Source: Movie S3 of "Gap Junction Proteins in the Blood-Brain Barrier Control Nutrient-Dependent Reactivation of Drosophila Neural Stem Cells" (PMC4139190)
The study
The authors ask how feeding is linked to the behaviour of quiescent neural stem cells in the Drosophila larval brain, looking at the glia of the blood-brain barrier (BBB), large flat cells that envelop the brain. They film calcium in these glia in living larvae.

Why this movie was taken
It shows a just-hatched control larva (ALH0, 0 h after larval hatching), before it starts to feed, for comparison with larvae in other nutritional states. moody-GAL4 drives both markers in the BBB glia: GCaMP3 (green, calcium sensor, brighter when calcium rises) and mCD8-RFP (red, cell membrane). The whole larva is immobilised under a coverslip in oil, ventral side down; a single confocal plane is imaged with a 40x objective. The larva can move, so focus may shift. Anterior is probably left, as in the related figure. One panel, about 25 min in total; 1 s of movie is 70 s of experiment. No scale given.

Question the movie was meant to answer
Does calcium change over time in the BBB glia of an unfed, newly hatched larva, and how do any changes in different regions relate to each other?

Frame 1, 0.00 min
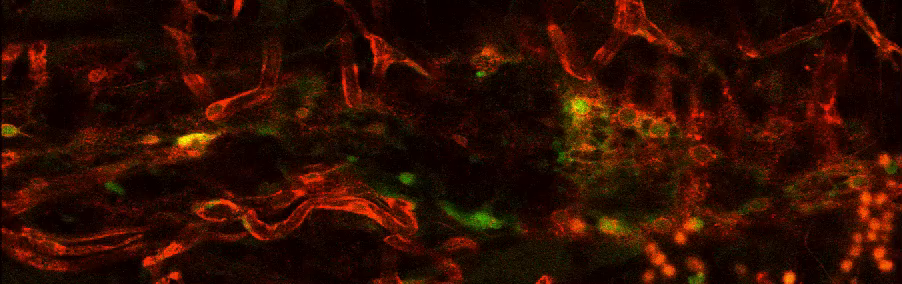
The blood-brain barrier of the larval brain is a sheet of very large, flat glia wrapped around the neural tissue, sealed by septate junctions and, from other work, also linked by gap junctions. It separates hemolymph from neurons and neural stem cells. At hatching most of those stem cells are quiescent. In fed larvae, dietary amino acids sensed by the fat body lead these glia to release insulin-like peptides, which restart stem-cell division. This larva has not eaten, so the recording probes the glia before that nutritional signal: does their calcium change, and do separate regions change independently or together?

At this moment resting calcium looks low and uneven. In the probable brain region, enlarged here, mCD8-RFP outlines a patchwork of membranes and rounded profiles, perhaps glial perinuclear regions or enwrapped cell bodies. GCaMP is faint in most of them but strong in one profile at the patch's edge, with weaker signal beside it. That contrast may mean higher calcium, but sensor amount or focal depth could also produce it, and one frame cannot show activity. The branching tubes outside the patch are probably tracheae, and the clustered round bodies may be autofluorescent gut or fat material; neither should be read as barrier glia.

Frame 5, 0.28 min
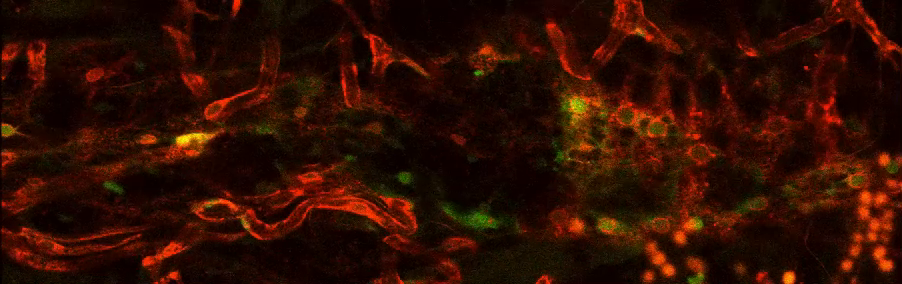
The barrier glia show no detectable calcium event over these 17 seconds. The GCaMP-rich profile at the edge of the patch stays bright, its rounded neighbours stay dim, and no rise spreads from one to another. The slight differences in signal are within frame-to-frame noise, and the mCD8-RFP outlines hold their shape and place, so movement is not obviously hiding a response.

This steadiness makes a brief spike in the bright profile less likely. It probably has a sustained higher resting calcium, more sensor, or more cytoplasm in the focal plane. Several neighbours have a membrane rim around a GCaMP-containing interior, which fits compact cell bodies better than thin barrier sheet, though a single plane cannot settle their identity.

The unfed glia therefore look quiet so far, but slow or infrequent calcium changes could easily be missed in so short a window.

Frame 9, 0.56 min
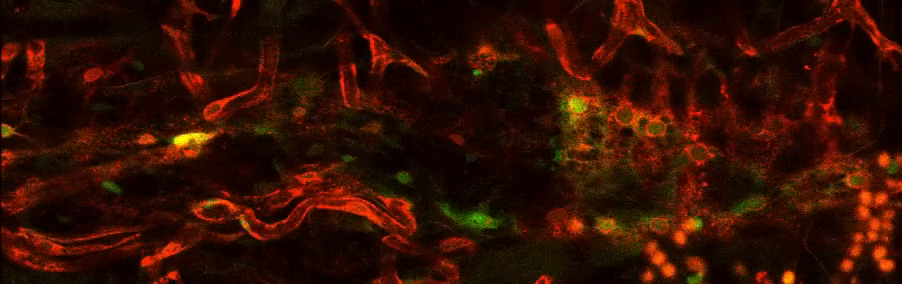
The barrier glia remain quiet. Over these 17 seconds no patch of membrane shows a GCaMP rise that spreads to its neighbours. The GCaMP-rich profile at the patch edge keeps its signal, and the membrane-ringed bodies beside it stay dim and nearly in place, changing only within flicker.

The activity is outside the patch. The elongated cell on the probable anterior side gains about 25% in GCaMP while its mCD8-RFP rises about 7%, so movement alone is an unlikely explanation, though more of the cell may be entering the plane. The spindle-shaped cell between it and the patch brightens by about a third within 8 seconds and stays above its starting level. That could be a brief calcium rise, with its membrane signal changing much less. Neither cell is clearly barrier glia.

About half a minute of steady signal argues against rapid, continuous flickering in the glia in view. It cannot exclude slow oscillations or rare waves. In other tissues, gap-junction-coupled cells can pass such waves over seconds to minutes.

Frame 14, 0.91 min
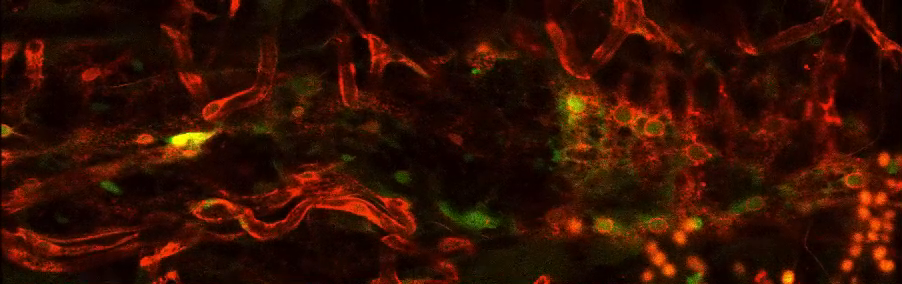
The barrier glia still show no calcium event: over these 21 seconds no GCaMP rise starts in the patch or passes between neighbours. The GCaMP-rich profile at its edge keeps its contrast with the dimmer glial membrane around it, which favours a stable difference in resting calcium, sensor level or depth over a passing spike.

Outside the patch, the elongated cell on the probable anterior side keeps brightening. It gains roughly another quarter in GCaMP while its mCD8-RFP hardly changes, so calcium is probably climbing there, although a larger slice of the cell is also in view. The spindle-shaped cell falls back to about its level at 0.28 min, so its earlier rise was brief. The two no longer change together, and neither change reaches the patch, so they give no sign of activity shared with the barrier glia.

Nearly a minute without a glial response suggests that any activity before feeding is infrequent or slow here, or lies outside this plane.

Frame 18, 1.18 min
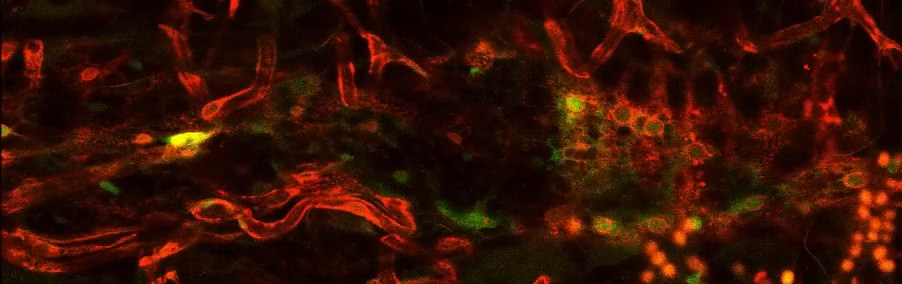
The barrier glia stay quiet for another 17 seconds. No GCaMP rise starts in the patch, and none passes between the GCaMP-rich profile at its edge, the membrane-ringed bodies and the diffuse signal among them. Small differences come and go within the flicker. The mCD8-RFP rims keep their shape and nearly their place, so a large focus shift is unlikely to be hiding a strong response.

The elongated cell on the probable anterior side has stopped climbing and holds its higher GCaMP level, about half as bright again as at 0.28 min. The spindle-shaped cell stays near its starting level, so its earlier rise has the time course of a short transient that has ended.

More than a minute of steady signal makes fast, repeated spiking in the visible glia unlikely. It does not show that they are uncoupled: gap junctions could be open with no calcium rise to pass on, and slower or rarer events could still follow.

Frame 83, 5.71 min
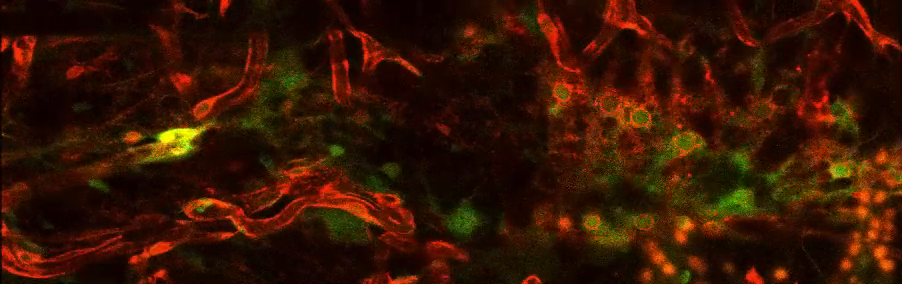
The barrier glia are no longer quiet: GCaMP now rises and falls across much of the patch. A first, weaker pulse builds from about 3.1 min and peaks near 3.4 min. Stronger ones peak near 4.4 and 5.4 min, giving a cycle of about 58 s. In each, the membrane-ringed bodies and the diffuse sheet between them brighten within about 20 s and fade over about 35 s; the last is still fading at 5.71 min. Most of the patch reaches half its rise within one or two frames, about 4 to 8 s, and no region leads consistently, so the calcium looks coordinated.

GCaMP changes about 2.5-fold in these bodies while their mCD8-RFP changes by less than a tenth, favouring calcium oscillation over movement. Gap junctions could carry the signal between cells; a shared outside trigger is also possible, since tracheal tubes beside the glia swing slightly before the two stronger rises. The elongated cell outside the patch stays bright throughout.

The GCaMP-rich edge profile has lost about 40% of its signal but keeps its membrane rim, and it does not pulse. Its earlier brightness was therefore not a stable property, and not every labelled body joins the rhythm.

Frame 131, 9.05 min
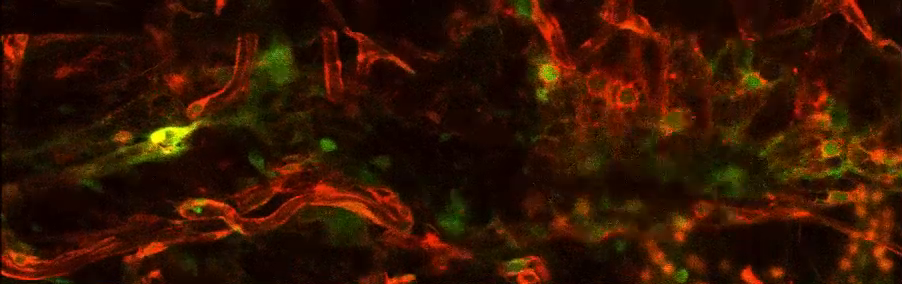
The barrier glia are still oscillating, with pulses peaking near 6.4, 7.45 and 8.6 min, a little over a minute apart, and their coordination is good but not exact. In the last pulse GCaMP is lowest near 8.15 min, then jumps by 8.29 min in a central membrane-ringed body, the cytoplasm beside it and the diffuse body toward the probable posterior. Most other regions follow within one or two frames, and the outlying ringed bodies along the margin lag by up to about 8 s. The decline takes about 35 s, slower than the rise of about 20 s.

A glial region along one margin falls only by about a third before rising again, and one outlying ringed body stays bright at 9.05 min without joining this pulse. The regions share a rhythm but not exact phase.

The fast rise and slow fall would fit release from internal stores followed by pumping back, and the short lags would fit gap-junction coupling or a shared trigger reaching cells of different sensitivity. All are guesses. The tissue also shifts slightly 15 to 20 s before each rise and swings back near the peak. The shift is small beside a ringed body, so it cannot easily create these pulses, but a body movement could be linked to them. The elongated cell outside the patch does not follow the rhythm.

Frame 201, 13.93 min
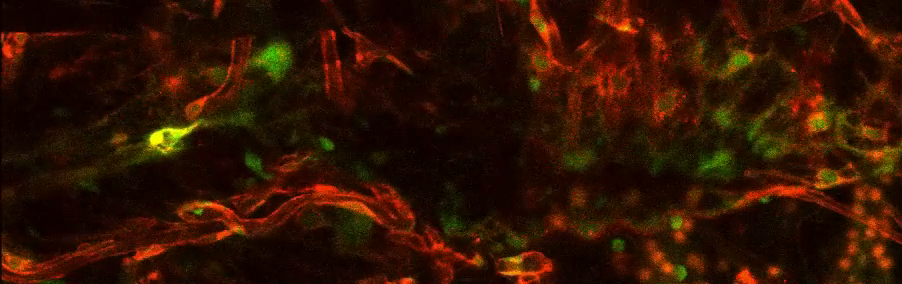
The barrier glia are still oscillating without food. Pulses peak near 9.6, 10.8, 12.05 and 13.4 min, so the cycle has slowed from about 60 to nearly 80 s, and in the last pulse calcium rises in sequence across the tissue. GCaMP is lowest near 13.0 min. By 13.09 min it is rising in the glial patches at the probable anterior end, on both sides of the dark gap. The central diffuse body jumps about 4 s later, and ringed bodies toward the probable posterior reach half their rise about 8 s after the anterior patches. The anterior strip on the far side of the gap fades first, while the posterior bodies are still declining at 13.93 min.

The diffuse body, an early responder at 8.29 min, comes second this time, so no single cell starts every pulse. A wave passed through gap junctions could produce the sequence, as could a shared trigger reaching cells with different sensitivities.

The mCD8-RFP outlines again jerk slightly about 20 s before the rise, and similar shifts precede the other pulses, so movement and calcium recur together; the movie does not show whether one causes the other. The elongated cell still does not follow the rhythm. Slight changes in plane since 9.05 min make brightness comparisons with that frame unreliable.

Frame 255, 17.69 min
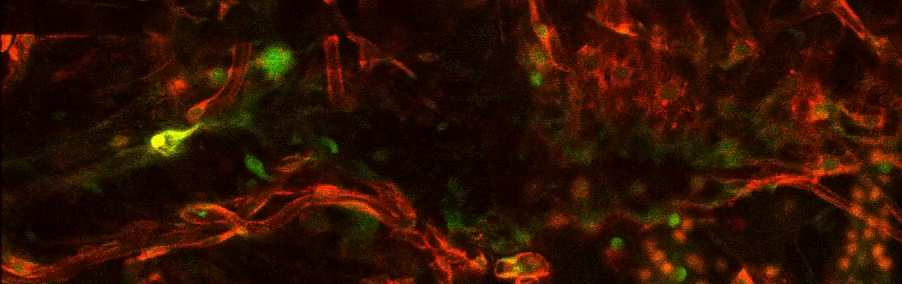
The barrier glia have begun to skip: no full pulse follows at the usual interval after 13.4 min. Near 14.5 min only the anterior strip brightens for a few frames, during a sharp tissue movement, while the rest keeps fading. A full pulse then comes at 15.8 min, about 2.4 min after the last and as strong as earlier ones. It again starts toward the probable anterior and reaches half its rise at the posterior end roughly 9 s later.

After that GCaMP falls to a low by about 16.7 min. Near 17.3 min the anterior strip and the diffuse body brighten modestly, the first for about 15 s and the second until about 17.6 min, but the ringed bodies toward the posterior do not follow. The tissue moves slightly at this moment, so part of the change may be focus; a weak local calcium rise that fails to recruit its neighbours is the other reading.

The glia can therefore still pulse fully but do so less often. Slower refilling of stores, a higher threshold or a failing trigger could each lengthen the interval. General bleaching is less likely, because the 15.8 min pulse is full-sized and the elongated cell stays bright.

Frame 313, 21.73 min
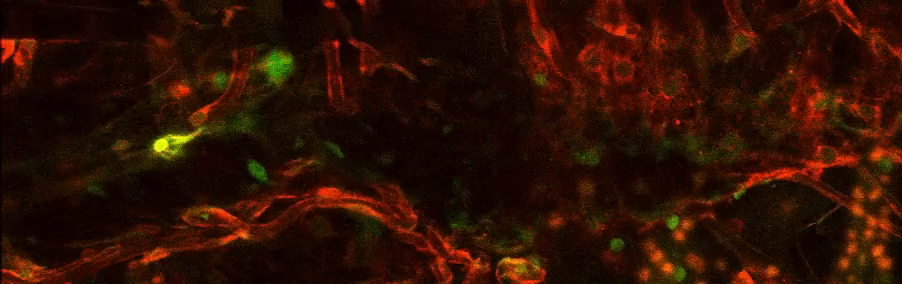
The barrier glia fire one strong pulse near 19.0 min, about 3.2 min after the last, and are otherwise quiet. In that pulse GCaMP about doubles across the visible tissue, matching the earlier pulses, and fades by about 20 min. The anterior strip and the patches on the far side of the dark gap begin first; the middle and posterior glia follow by roughly 7 to 10 s. This is the third full pulse in a row with an anterior lead, so the starting region is now fairly consistent.

From 20.54 to 21.73 min no region shows a full cycle. The anterior strip alone brightens briefly near 20.75 and 21.3 min and fades each time, while ringed bodies toward the posterior stay dim. The tissue jerks slightly near 21.0 to 21.3 min, so these small rises may be local calcium events or movement through the plane.

The unfed glia have therefore shifted from about one pulse per minute to one every few minutes without losing pulse strength. A threshold now reached less often, slower store refilling or a rarer trigger could explain this; stress from immobilisation is another possibility. The still-bright elongated cell argues against general bleaching.

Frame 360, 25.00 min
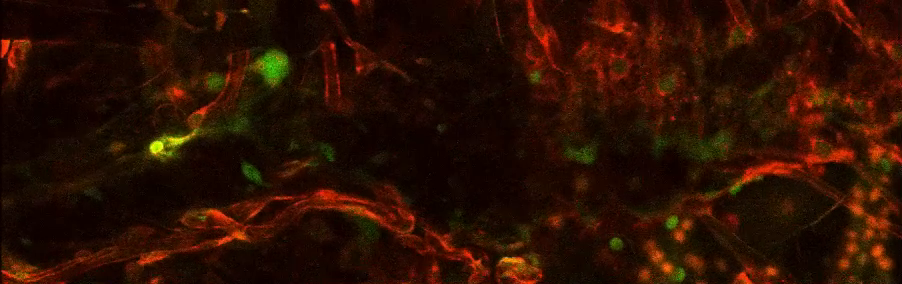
The barrier glia give one more pulse, near 22.35 min and about 3.3 min after the last, then return to their quiet level. This pulse is about a third weaker, and it recruits the probable posterior end least: the anterior strip and the glia beside the dark gap brighten strongly, while the posterior glia rise less than half as much as in the pulse before. A sharp tissue jerk, among the largest of the recording, comes about 10 s before the half-rise. It may be linked to the trigger, or may have moved some posterior glia out of the plane.

From 23.82 to 25.00 min most ringed bodies and posterior glia change little. The central diffuse body and the glia beside it gain slight GCaMP signal by about 24.4 to 24.6 min, then fade, and the anterior strip brightens modestly. The tissue moves again near 24.8 min, so focus may contribute.

The activity has therefore become rare rather than stopped. Weak store release that fails to recruit neighbours could explain the small local rises, but so could low coupling. Across the recording, these unfed glia oscillate with loosely phased regions. Oscillation itself therefore does not require feeding, which might instead affect its timing, strength or synchrony; that needs the fed comparison.

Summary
The blood-brain barrier glia are large, flat cells that seal the larval brain and, in fed larvae, help reactivate neural stem cells. In this unfed larva they were quiet for about 3 min, apart from a faint rise near 2.6 min. GCaMP then pulsed 13 times across the visible central nervous system, weakly at 3.4 min and strongly from 4.4 min. Each pulse rose in about 20 s and faded over about 35 to 45 s. The interval stretched from about 58 to 79 s by 13.4 min. After that came only three full pulses, at 15.8, 19.0 and 22.35 min, separated by 2.4, 3.2 and 3.3 min. The rise near 14.5 min was confined to an anterior strip.

The pulses at 15.8 and 19.0 min were full-sized, so the glia fired less often before they fired more weakly. Store release passed through gap junctions is a plausible mechanism, but this movie does not test it.

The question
Yes, calcium changes over time in the unfed glia. GCaMP rose about 2.5-fold in ringed bodies at 5 min while mCD8-RFP changed by less than a tenth, so the small movements that accompany the pulses cannot easily produce them.

Regions share each pulse but are not exactly in phase. Half the tissue rises within about 3 to 6 s, but outlying and posterior parts lag, giving a total spread of roughly 8 to 16 s. From 13 to 19 min the probable anterior end led. In the fed movie of the same study, the pulse examined started in nearly all of the active tissue within one frame, so tighter timing may be what feeding adds. Later work describes glial insulin-like peptide secretion as relying on gap-junction-dependent, coordinated calcium oscillations [PMC5754201]. One larva per state, drift, a single plane and uncertain cell identity limit the comparison.

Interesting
1. The rhythm slows gradually, then its interval jumps to 2.4 and about 3.2 min. Between the late pulses the anterior strip sometimes brightens alone, near 14.5, 17.3, 20.75 and 21.3 min, as if a pulse started but failed to spread. Store refilling, excitability or coupling may decline, or immobilisation may stress the glia. I am confident of the slowing, less so of the failed starts, since several coincide with movement. Test by longer volumetric imaging, with SERCA or IP3-receptor knockdown.

2. The starting region changes. Early pulses have no consistent leader, while those at 13.4, 15.8 and 19.0 min begin at the probable anterior end and travel back over about 8 to 10 s. A pacemaker may emerge as the rhythm slows, or the drifting plane may reveal different cells. Confidence is moderate. Test by ablating the anterior glia or uncaging IP3 there, with and without innexin knockdown.

3. The tissue shifts before nearly every pulse: a small jerk comes about 10 to 25 s before the half-rise in 12 of 13, and the neighbouring tracheal tubes often move further and swing back near the peak. A body contraction or motor burst might trigger glial calcium, or both might follow a common rhythm. Similar jerks without a full pulse, near 14.3 and 21.0 min, show that movement is not sufficient. Confidence in the timing is moderate, in the cause low. Test by imaging neuronal and glial calcium together, silencing motor neurons, and using a calcium-insensitive cytoplasmic marker.

